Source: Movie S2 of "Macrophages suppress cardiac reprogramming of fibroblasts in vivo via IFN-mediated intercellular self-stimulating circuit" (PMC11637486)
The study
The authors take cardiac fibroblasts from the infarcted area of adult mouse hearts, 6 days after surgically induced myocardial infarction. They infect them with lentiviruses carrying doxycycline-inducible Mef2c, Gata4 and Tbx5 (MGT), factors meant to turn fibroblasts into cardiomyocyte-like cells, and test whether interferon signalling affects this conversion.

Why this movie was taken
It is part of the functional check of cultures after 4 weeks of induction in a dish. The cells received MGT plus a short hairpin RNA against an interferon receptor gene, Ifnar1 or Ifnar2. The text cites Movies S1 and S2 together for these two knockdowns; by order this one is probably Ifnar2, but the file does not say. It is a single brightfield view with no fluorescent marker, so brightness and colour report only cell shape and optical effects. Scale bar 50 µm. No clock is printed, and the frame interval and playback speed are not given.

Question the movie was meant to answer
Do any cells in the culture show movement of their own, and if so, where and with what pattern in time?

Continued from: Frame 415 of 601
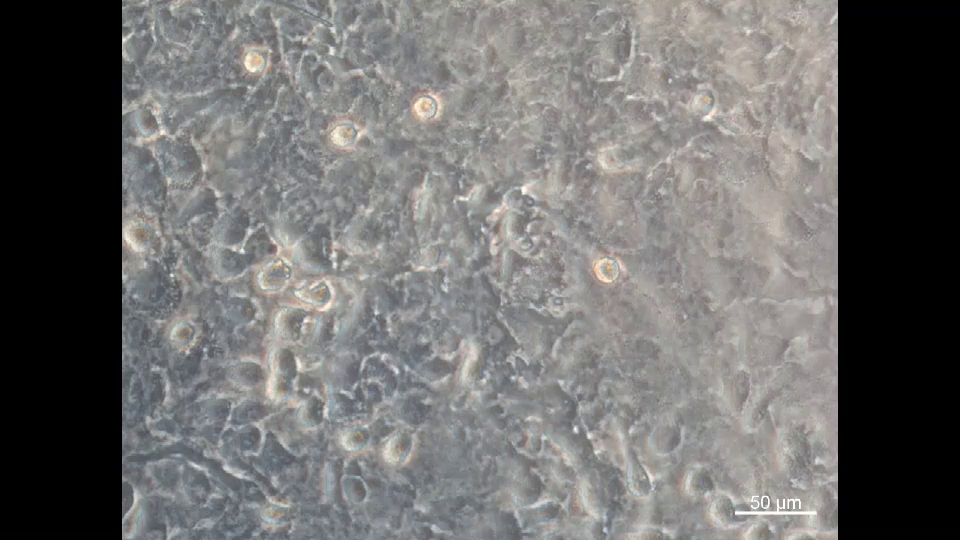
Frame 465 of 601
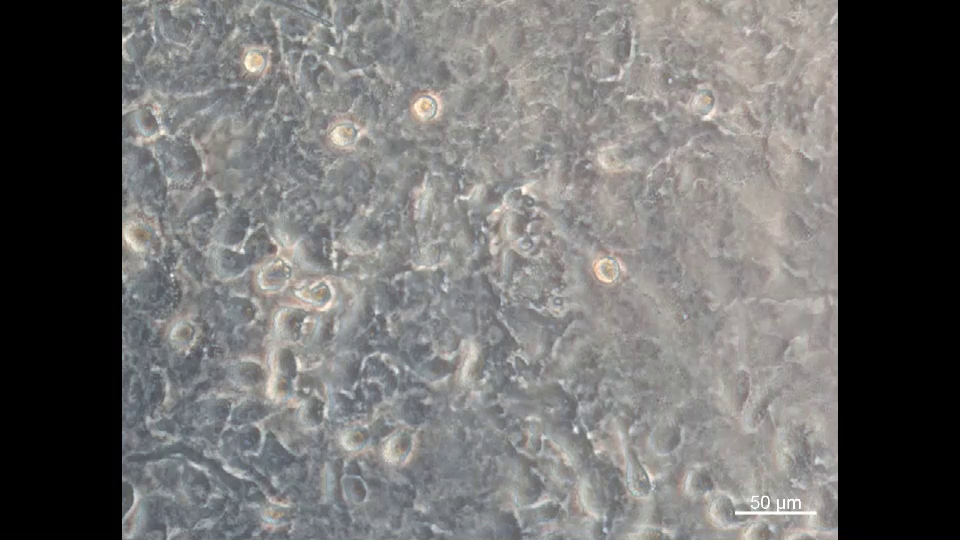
The bridge makes its strongest pull near frame 435, when the flank sheet beside it also shortens. Both had moved near 429, and they move together again near 451. The elongated strip beats on its own near 447, and the flat cell beside the club-shaped cell near 455, again drawing about 1 µm toward the club while the club hardly shifts. The lobes of the central cluster vary in shading but do not beat.

The sheet and bridge now share several beats, while the strip and the cell beside the club keep separate times. Close neighbours are the most likely to be joined by gap junctions or by adhesion, and this movement fits both. The close pair of beats at 429 and 435 could be an early extra firing, or a shortening whose centre moved between the two moments.

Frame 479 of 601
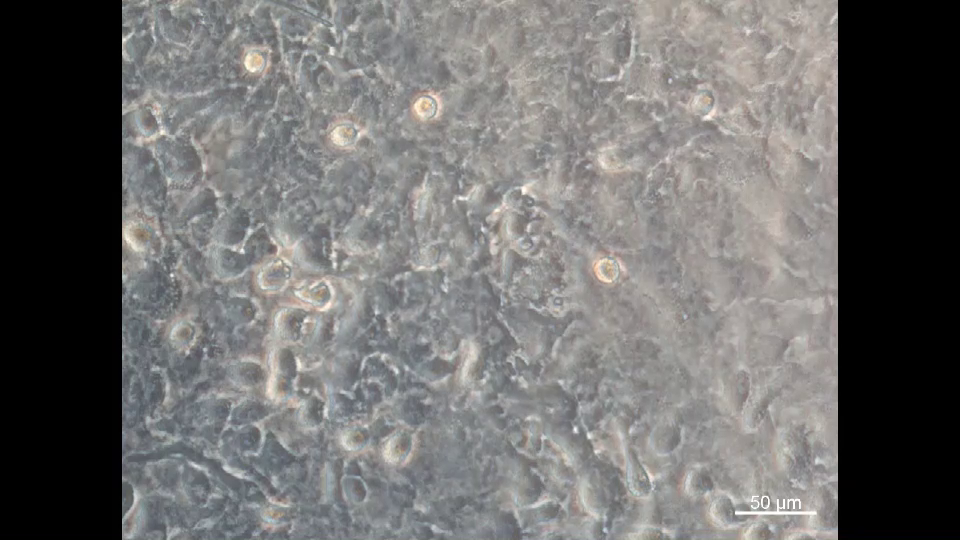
Three patches beat in turn over this short stretch. The flank sheet and bridge shorten near frame 467, the flat cell beside the club-shaped cell near 473, and the elongated strip near 479. The sheet is back at rest by 479, when the strip is displaced. The lobed cluster, the small round body on it and the refractile rounded cell stay put.

This order might suggest a wave travelling from one patch to the next. The cell beside the club and the strip lie in different directions from the sheet, however, and earlier beats came in other orders, so independent firing is more likely. Quick relaxation of one patch while another is shortening also rules out focus change or stage movement, which would shift the whole field together.

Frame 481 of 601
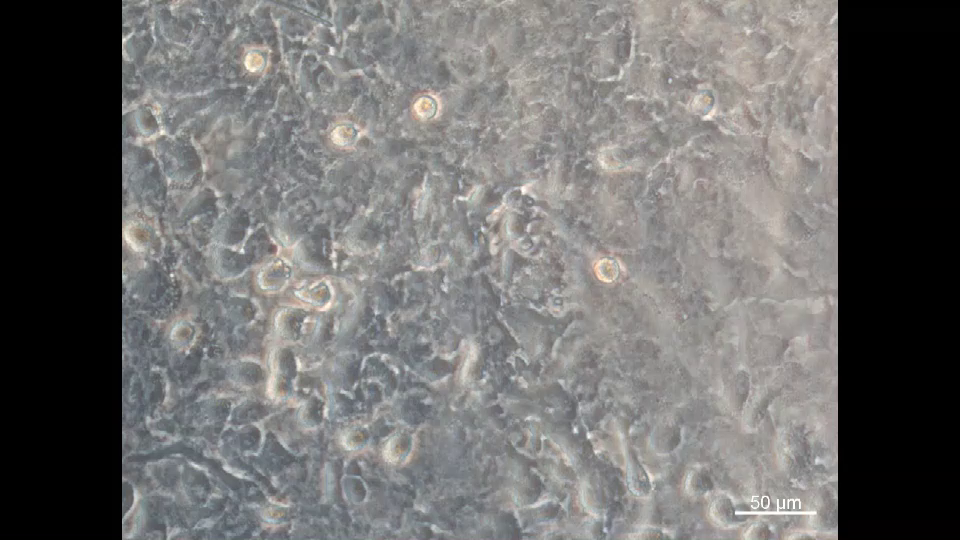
The elongated strip relaxes in this step, returning most of the way from its displacement at frame 479. The flank sheet starts to move as the strip lets go, and the edge of the lobed cluster shifts slightly with it. The small round body loses some of its crisp rim and the granular patch looks smoother, but distant cells are redrawn at the same moment, so those changes are compression and not shape change.

The strip's fall and the sheet's rise happen together, which shows again that the two are out of phase. Relaxation this quick fits a muscle-like calcium cycle better than slow non-muscle tension. The sheet's movement is only beginning and needs its return to count as a beat.

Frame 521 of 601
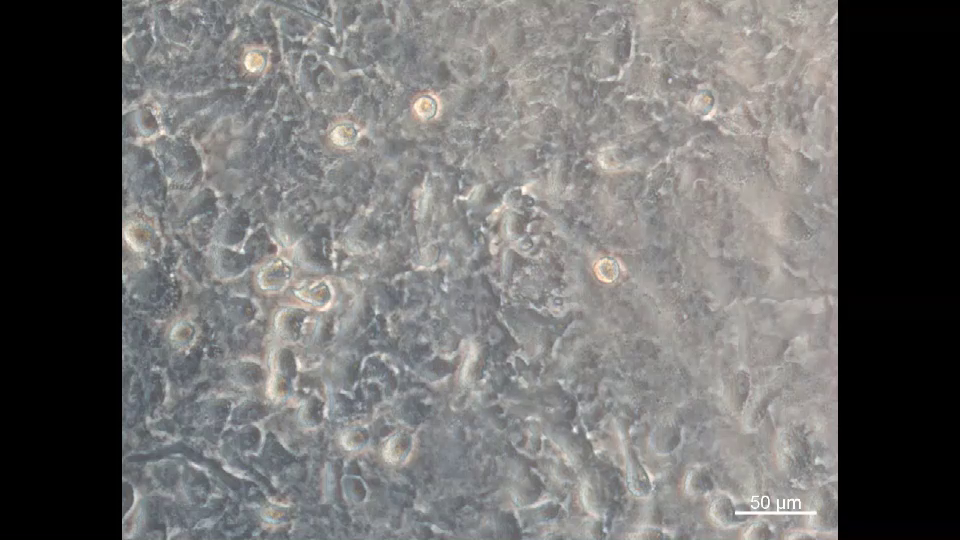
The flank sheet and bridge beat together near frames 487 and 511, and at 521 the sheet is shortening again. The elongated strip moves near 499, the flat cell beside the club-shaped cell weakly near 505 and again at 521, and the flat area between granular patch and club near 497 and 511. The lobes of the cluster look smoother at 521, but they do not shift with the sheet.

The sheet and bridge move together often enough to suggest that they are joined, electrically or mechanically. The lobed cluster stays passive next to them, so it may be piled or dying cells resting at the edge of the contractile area. The sheet goes 24 frames between its two full beats here, against about 16 in its more regular stretches, so its rhythm remains uneven or some beats are missed in sampling.

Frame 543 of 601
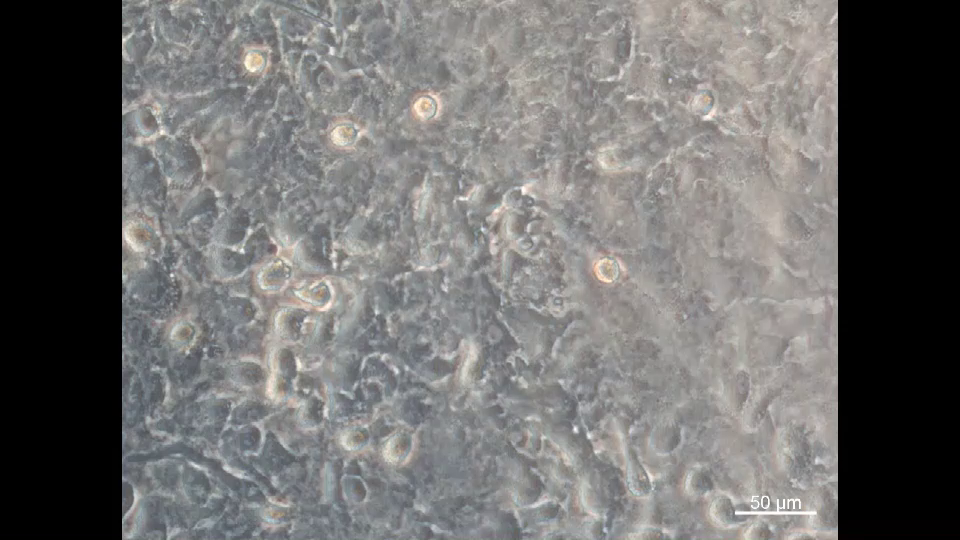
The flank sheet and the flat cell beside the club-shaped cell finish a beat by relaxing just after frame 523. The elongated strip then shortens near 529, and the flank sheet moves again near 541 and is recovering at 543. The lobed cluster looks sharper in relief at 543 but does not shift, and the video is redrawn across the whole field at 541, so compression is the best account of the cluster's change.

The contractile cells are therefore the flat ones around the cluster. A flat, spread cell can shorten with little change in outline because its ends are anchored, and the movement then shows as internal texture sliding toward a point. That makes such a beat easy to overlook beside raised, high-contrast lobes.

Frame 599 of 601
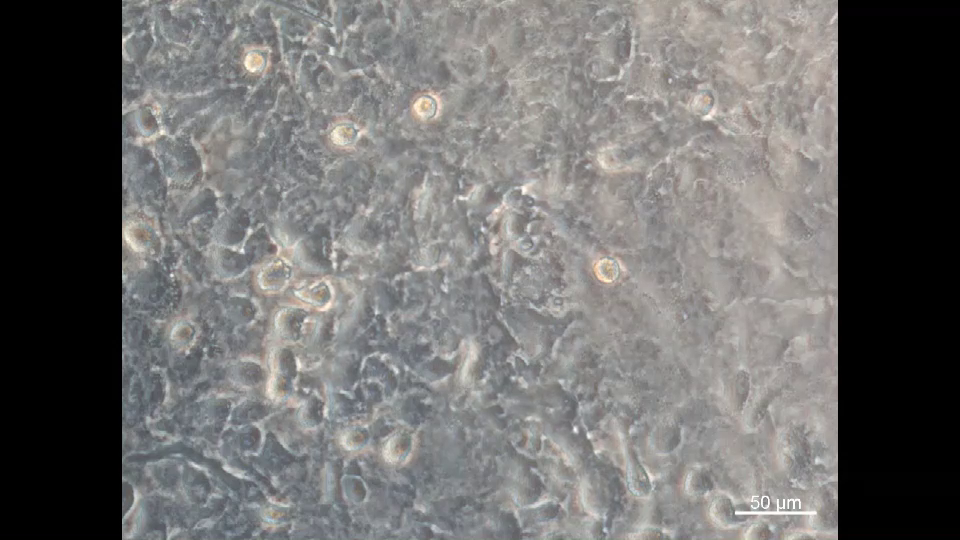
Beating persists to the end of this stretch. The flank sheet shortens near frames 559, 573 and 589, about 14 to 16 frames apart, the bridge near 547 and strongly near 589, and the elongated strip near 553. The flat cell beside the club-shaped cell contracts near 573, and the flat area between it and the granular patch near 575 and 595. The lobed cluster varies only in shading, and the refractile rounded cell stays in place.

The sheet again comes close to a regular rhythm, as it did in its earlier even run, while its neighbours keep other times. Sustained beating with no visible change in resting shape suggests that each pull is elastic and fully recovered. The frames show self-generated movement, but without a control culture they cannot show whether knocking down the interferon receptor made more cells beat.

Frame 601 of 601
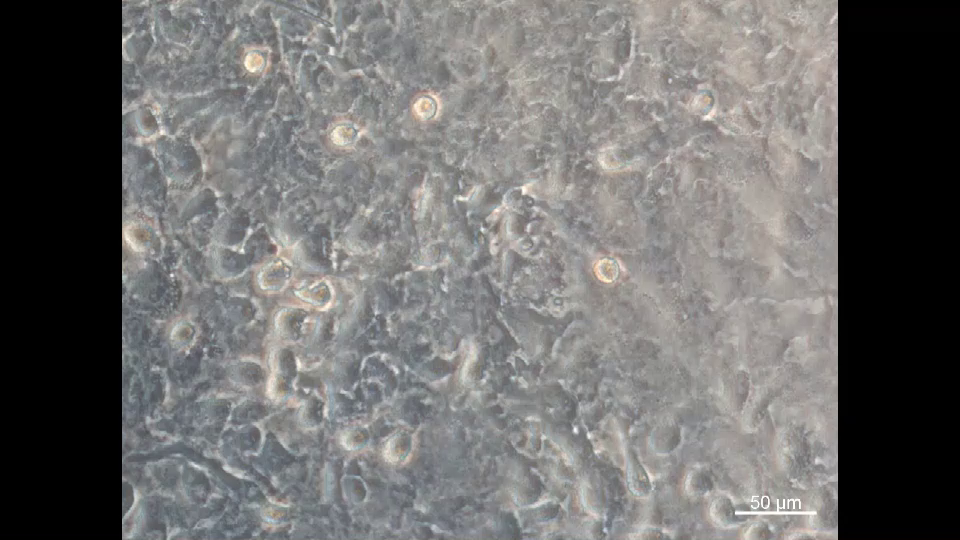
The flank sheet appears to begin one more contraction at the last frame, shifting by about half a micrometre while cells elsewhere stay in register. The movie ends before it can relax. The lobed cluster's change in shading comes with a redraw of the whole image and is not a beat.

Over the whole movie, several patches of flat cells have shortened and relaxed again and again, each with its own uneven timing: the flank sheet, the bridge at the cluster's tip, the elongated strip and the flat cell beside the club-shaped cell, with weaker movement between granular patch and club. Quick, repeated, local shortening with still surroundings is best explained by cardiomyocyte-like contraction. The sheet and bridge share beats more often than chance, while the others look independent. Calcium imaging with sarcomere staining, and a culture without the knockdown, would be needed to prove the mechanism and the receptor's part in it.

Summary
Mef2c, Gata4 and Tbx5 are meant to switch on cardiac genes in scar fibroblasts, while the Ifnar knockdown should dampen type I interferon signalling through JAK1/TYK2 and STAT1/STAT2. In other work type I interferon acting through IFNAR1 hindered reprogramming of fibroblasts to pluripotency (PMC12720005), so a similar brake here is plausible. A converted cell beats only if spontaneous firing, calcium cycling and assembled sarcomeres work together.

Several patches of flat cells beat throughout the movie. They are a broad sheet on the flank of the central lobed cluster, a bridge at the cluster's tip, an elongated strip running away from that bridge and a flat cell beside the club-shaped cell, with weaker movement between granular patch and club. Together they cover roughly a tenth of the field. Each shortens by up to about 1 µm and relaxes within a few frames, while the lobed cluster, the club-shaped cell, the granular patch and the rounded cells stay largely passive. Compression redraws the whole image every 30 frames, but that changes texture without moving borders.

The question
Yes, some cells move on their own. Clear examples are the flank sheet at frames 41, 125 and 319, the elongated strip at 171 and 285, and the flat cell beside the club at 233, 287 and 455. At its strongest beats the texture of a patch slides inward and then returns, and cells elsewhere hold their places. The flank sheet beat about 30 times, typically 16 frames apart; the bridge, the strip and the cell beside the club beat about 25 to 28 times each, typically 20 to 24 frames apart. Intervals are uneven. Each contraction lasts only about four frames and every second frame was measured, so some beats may be missed. The sheet and bridge coincide more often than chance; the other patches do not, which argues against one pacemaker driving the whole field. Seconds cannot be given, because the frame interval is unknown. The beating fits cardiomyocyte-like conversion, but without a control culture the effect of the knockdown cannot be judged.

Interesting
First, the flank sheet and bridge often move together, while the nearby strip usually keeps its own time. Gap junctions, or simple mechanical pulling, could join the first two. My confidence in either is low. Calcium imaging with a gap-junction blocker, then connexin 43 staining, would separate them.

Second, the beating is uneven. Immature pacemaking, current drained by coupled fibroblasts, or missed beats could cause this. Faster recording of the same patches with a calcium indicator, before and after blocking HCN channels or sarcoplasmic reticulum calcium release, would tell.

Third, the most striking structures do not drive the beat: the lobed cluster is only tugged at its edge, and the club-shaped cell hardly moves beside a contracting flat cell. The cluster could be piled-up or dying cells, and the beating flat cells could be converted fibroblasts or, less likely, heart muscle cells carried over from the infarct. Troponin T or α-actinin with cleaved caspase-3 would identify the first; lineage tracing of the fibroblasts would settle the second.

